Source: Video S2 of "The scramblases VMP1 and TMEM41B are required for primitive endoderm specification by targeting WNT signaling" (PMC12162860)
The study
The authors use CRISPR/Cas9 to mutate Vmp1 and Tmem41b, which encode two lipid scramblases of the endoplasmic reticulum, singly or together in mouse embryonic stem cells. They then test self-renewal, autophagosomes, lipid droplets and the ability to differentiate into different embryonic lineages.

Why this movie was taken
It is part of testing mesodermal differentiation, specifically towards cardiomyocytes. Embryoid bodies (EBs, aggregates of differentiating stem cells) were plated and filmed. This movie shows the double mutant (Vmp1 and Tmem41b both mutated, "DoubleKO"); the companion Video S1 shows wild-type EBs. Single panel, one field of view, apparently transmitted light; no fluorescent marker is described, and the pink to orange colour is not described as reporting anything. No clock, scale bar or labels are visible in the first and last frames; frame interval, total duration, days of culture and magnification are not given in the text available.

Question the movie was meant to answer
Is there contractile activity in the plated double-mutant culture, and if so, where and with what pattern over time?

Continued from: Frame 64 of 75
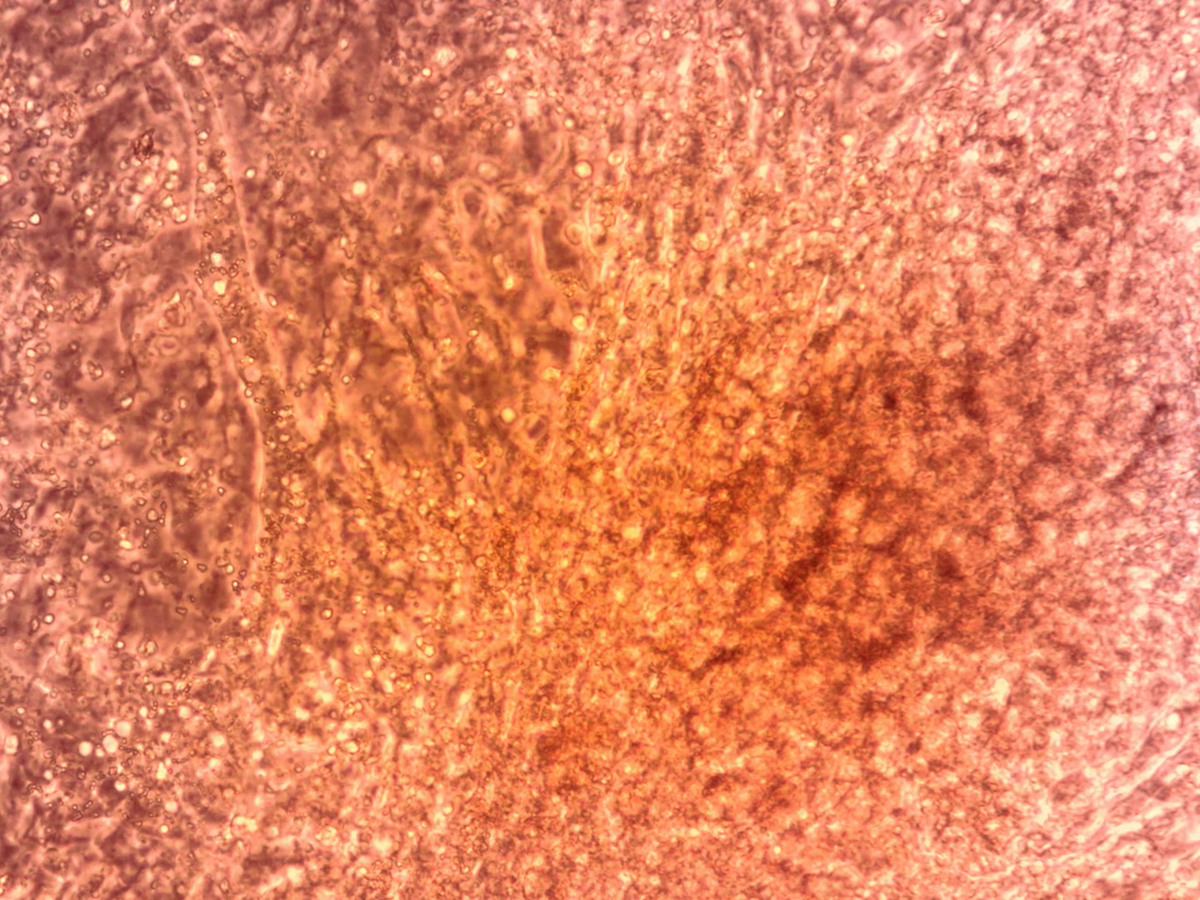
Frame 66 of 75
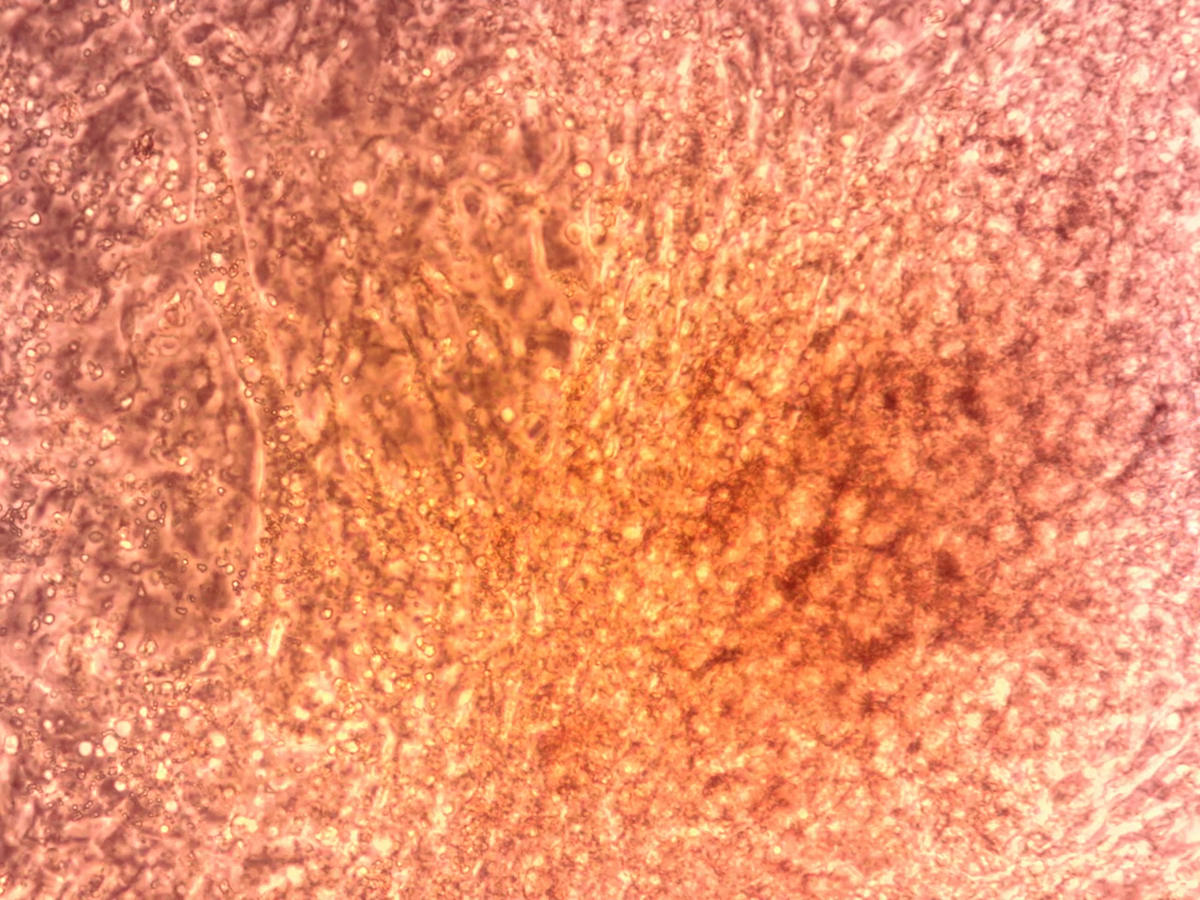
The double-mutant patch begins its sixth contraction at frame 66, ten frames after the fifth, following one more still frame. The first tissue to move is the cleft-facing side of the core and the cells just above it, which shift inward by less than 0.1% of the field width; the rest of the core has barely started and the flank has not moved. The whole field also brightens in this step, but brightening alone moved nothing at frame 60, and the cleft border and rod-like body keep their places now.

This beat happens to be caught earlier than the others, so it hints at where contraction starts: probably among cells on the core's cleft side, from which excitation would spread through the core and on to the flank. That these cells are the pacemaker is a guess, since the earliest visible shortening need not mark the earliest depolarisation.

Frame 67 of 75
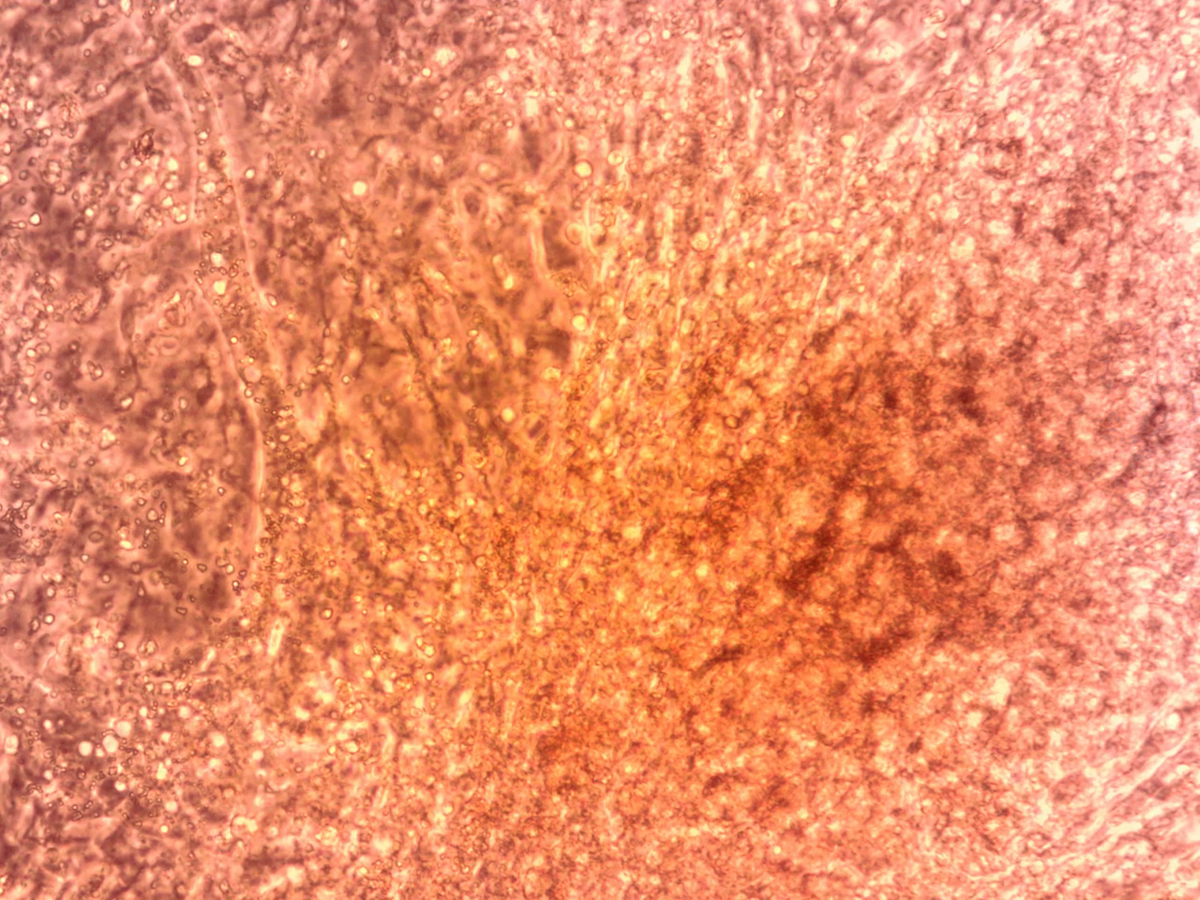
The sixth contraction spreads through the core and into the flank in this step. The core slides away from the cleft, and the flank, which had not moved at frame 66, is pulled toward the core by about 0.2% of the field width, while the cells that moved first are already easing back. The lower spot broadens and tilts, and the diagonal strand shifts and bunches. The cleft border, rod-like body and loose round bodies keep their spacing, so force does not visibly reach them.

The sequence runs from the core's cleft side, through the core, to the flank, as expected if gap junctions pass depolarisation from a leading group to its neighbours. The beats began at frames 9, 19, 32, 44, 56 and 66, so the gaps are ten to thirteen frames: a fairly regular rhythm with some variation. Self-pacing cardiomyocytes are the likeliest source, although muscle identity and calcium are not shown.

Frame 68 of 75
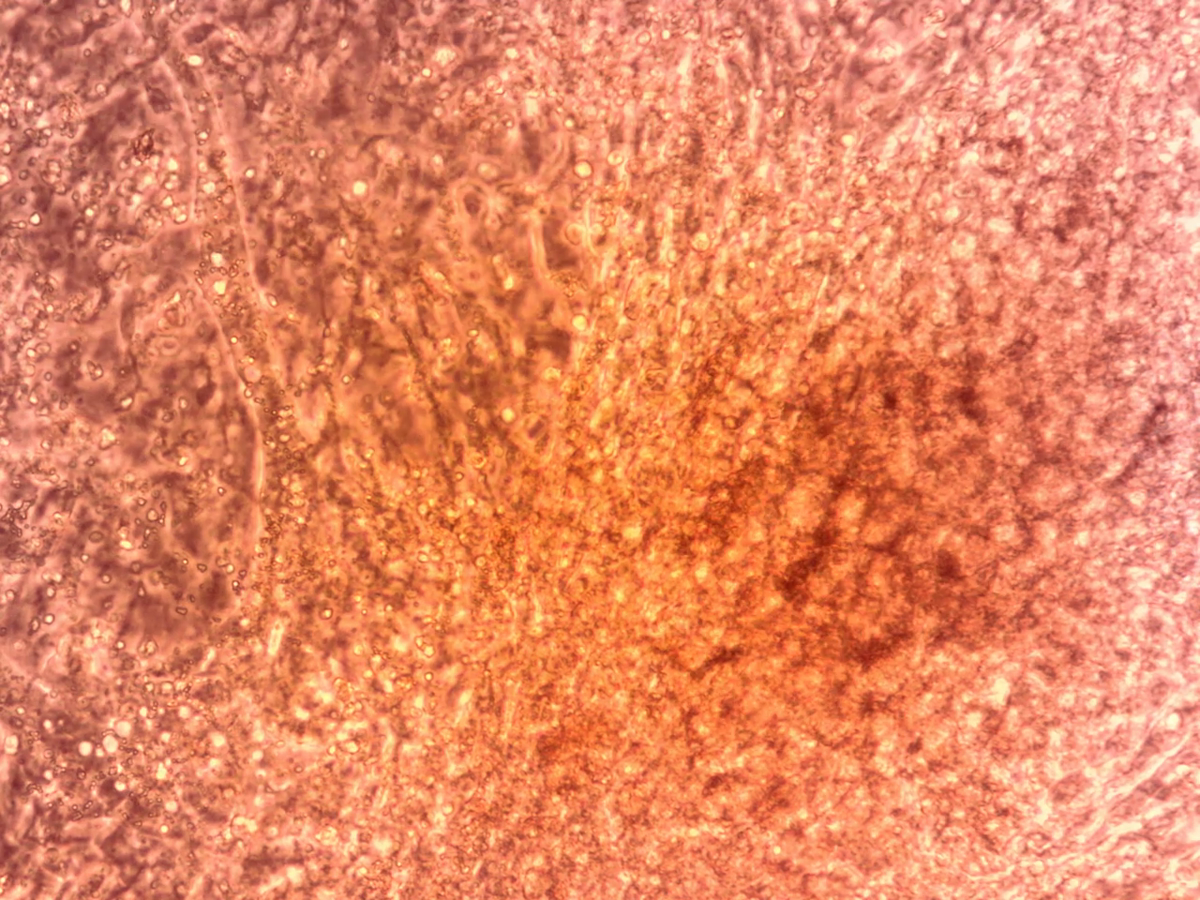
The core relaxes within one step of its sixth contraction. It slips back toward the cleft almost to its resting position, the lower spot draws back into a compact shape, and the diagonal strand regains its outline. The flank is only about two-thirds recovered, again lagging behind the core. Both cleft borders and the rounded bodies between them stay in place despite a tone change across the field, so the deformation remains local.

The same lag of the flank followed the earlier beats, so the order of contraction and relaxation is a stable property of this tissue: two contractile regions linked with a delay. Fast recoil fits calcium being cleared and stretched neighbours restoring the patch. Brief shortening against a longer rest is the usual shape of a spontaneous cardiomyocyte beat, here made by cells without either scramblase.

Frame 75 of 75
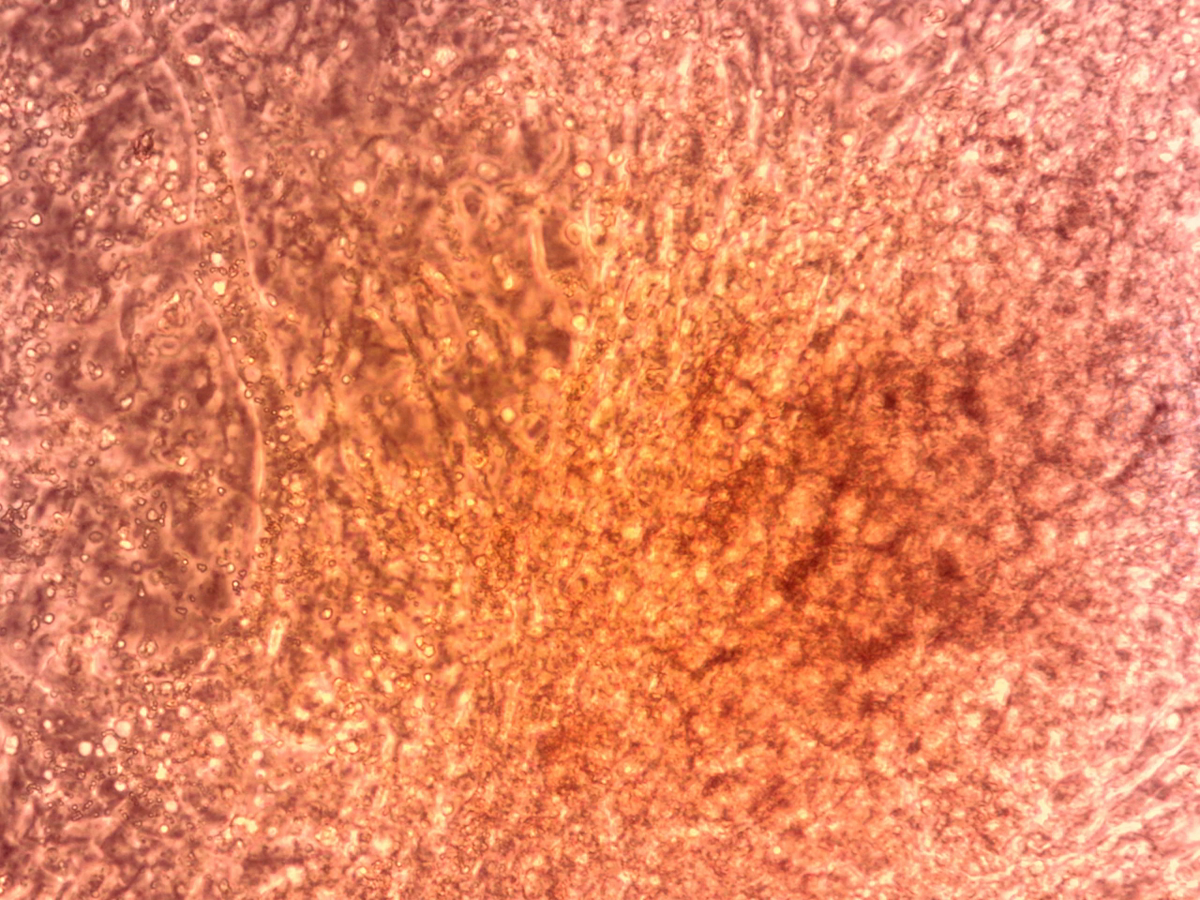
The double-mutant patch rests to the end of the movie. The flank settles by frame 69, and from then on the core's lower spot, paired upper spots and diagonal strand, the cleft borders and the loose bodies between them hold still. No extra beat follows. The core last began to pull at frame 66, so the next contraction, at ten to thirteen frames, would fall just after the movie ends.

Across the movie the same core and flank beat six times, at frames 9, 19, 32, 44, 56 and 66, each time with inward pull and full recoil within about three frames, and with the core ahead of the flank. Less than a fifth of the field moves, and the elongated cells and cleft take almost no part. The double mutant therefore contains a spontaneously and fairly regularly beating patch, most likely cardiomyocytes. One field cannot say whether such patches are rarer, weaker or slower than in wild type.

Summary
The double-mutant embryoid body has spread into a multilayered outgrowth, with a dense core, aligned elongated cells and a cleft strewn with rounded bodies. In other embryoid bodies, cardiomyocytes beat when depolarisation triggers calcium release from the sarcoplasmic reticulum, sarcomeres shorten, and calcium reuptake lets them relax; gap junctions synchronise the patch.

Here the core and the flank beyond it beat spontaneously. Contractions begin at frames 9, 19, 32, 44, 56 and 66, and the flank is finishing an earlier one at frame 1. In each beat the core slides away from the cleft and the flank is pulled toward the core, by 0.1 to 0.2% of the field width; both recoil to the same resting shape within about three frames. The core leads: the flank follows up to one frame later and relaxes later. Displacement fades with distance, so the elongated cells near the cleft and the cleft borders hardly move. Cardiomyocytes are the likeliest source, although their identity and calcium cycling are inferred. The common sideways jump at frame 63 was a recording fault.

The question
Yes, there is contractile activity. It is confined to the core, its immediate surroundings and its flank, less than a fifth of the field. The beat is brief, repeats every ten to thirteen frames and is fairly regular; its real rate is unknown without a clock. The wild-type Video S1 beats too, at about frames 1, 26 and 51. Its beats displace tissue up to nearly three times as far (about 0.6% of the field width), move about 40% of the field and last about twice as many frames, roughly 25 frames apart. Both duration and interval are about half as long in the mutant movie, which could be a faster beat or simply a longer frame interval. Strength and area could also vary between embryoid bodies, so one field each cannot show that the mutations weaken beating. Cells lacking both scramblases can probably make working heart muscle.

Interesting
First, the flank moves after the core, and at frames 10, 20 and 57 it is pulled farthest while the core is already relaxing. Passive towing should give simultaneous, smaller movement, so the flank probably holds its own contractile cells, excited with a delay. At frame 66 the core's cleft side moves first and may hold the pacemaker. Confidence is high for the order, moderate for conduction, low for the pacemaker site. Fast calcium or voltage imaging with troponin T and connexin 43 staining would test this.

Second, relaxation is prompt although VMP1 is reported to enhance SERCA activity [PMC11294092], and its loss lowered SERCA activity in a monocytic line [PMC9900977, a preprint]. Cardiac SERCA may work well enough without it, or sodium-calcium exchange may compensate. Confidence is low, because calcium and real time are not recorded. Calcium transients with timed frames, SERCA block and caffeine-triggered release, in single and double mutants against wild type, would tell.

Third, the sheet away from the patch is mechanically quiet, but a few small spots among the elongated cells and around the cleft change shape slowly throughout, without the beat's rhythm. They could be living cells moving their contents or edges, or loose debris drifting out of focus; the rounded bodies could be dying cells or debris. Confidence is low. Caspase-3 and membrane-integrity staining with longer time-lapse would separate these.

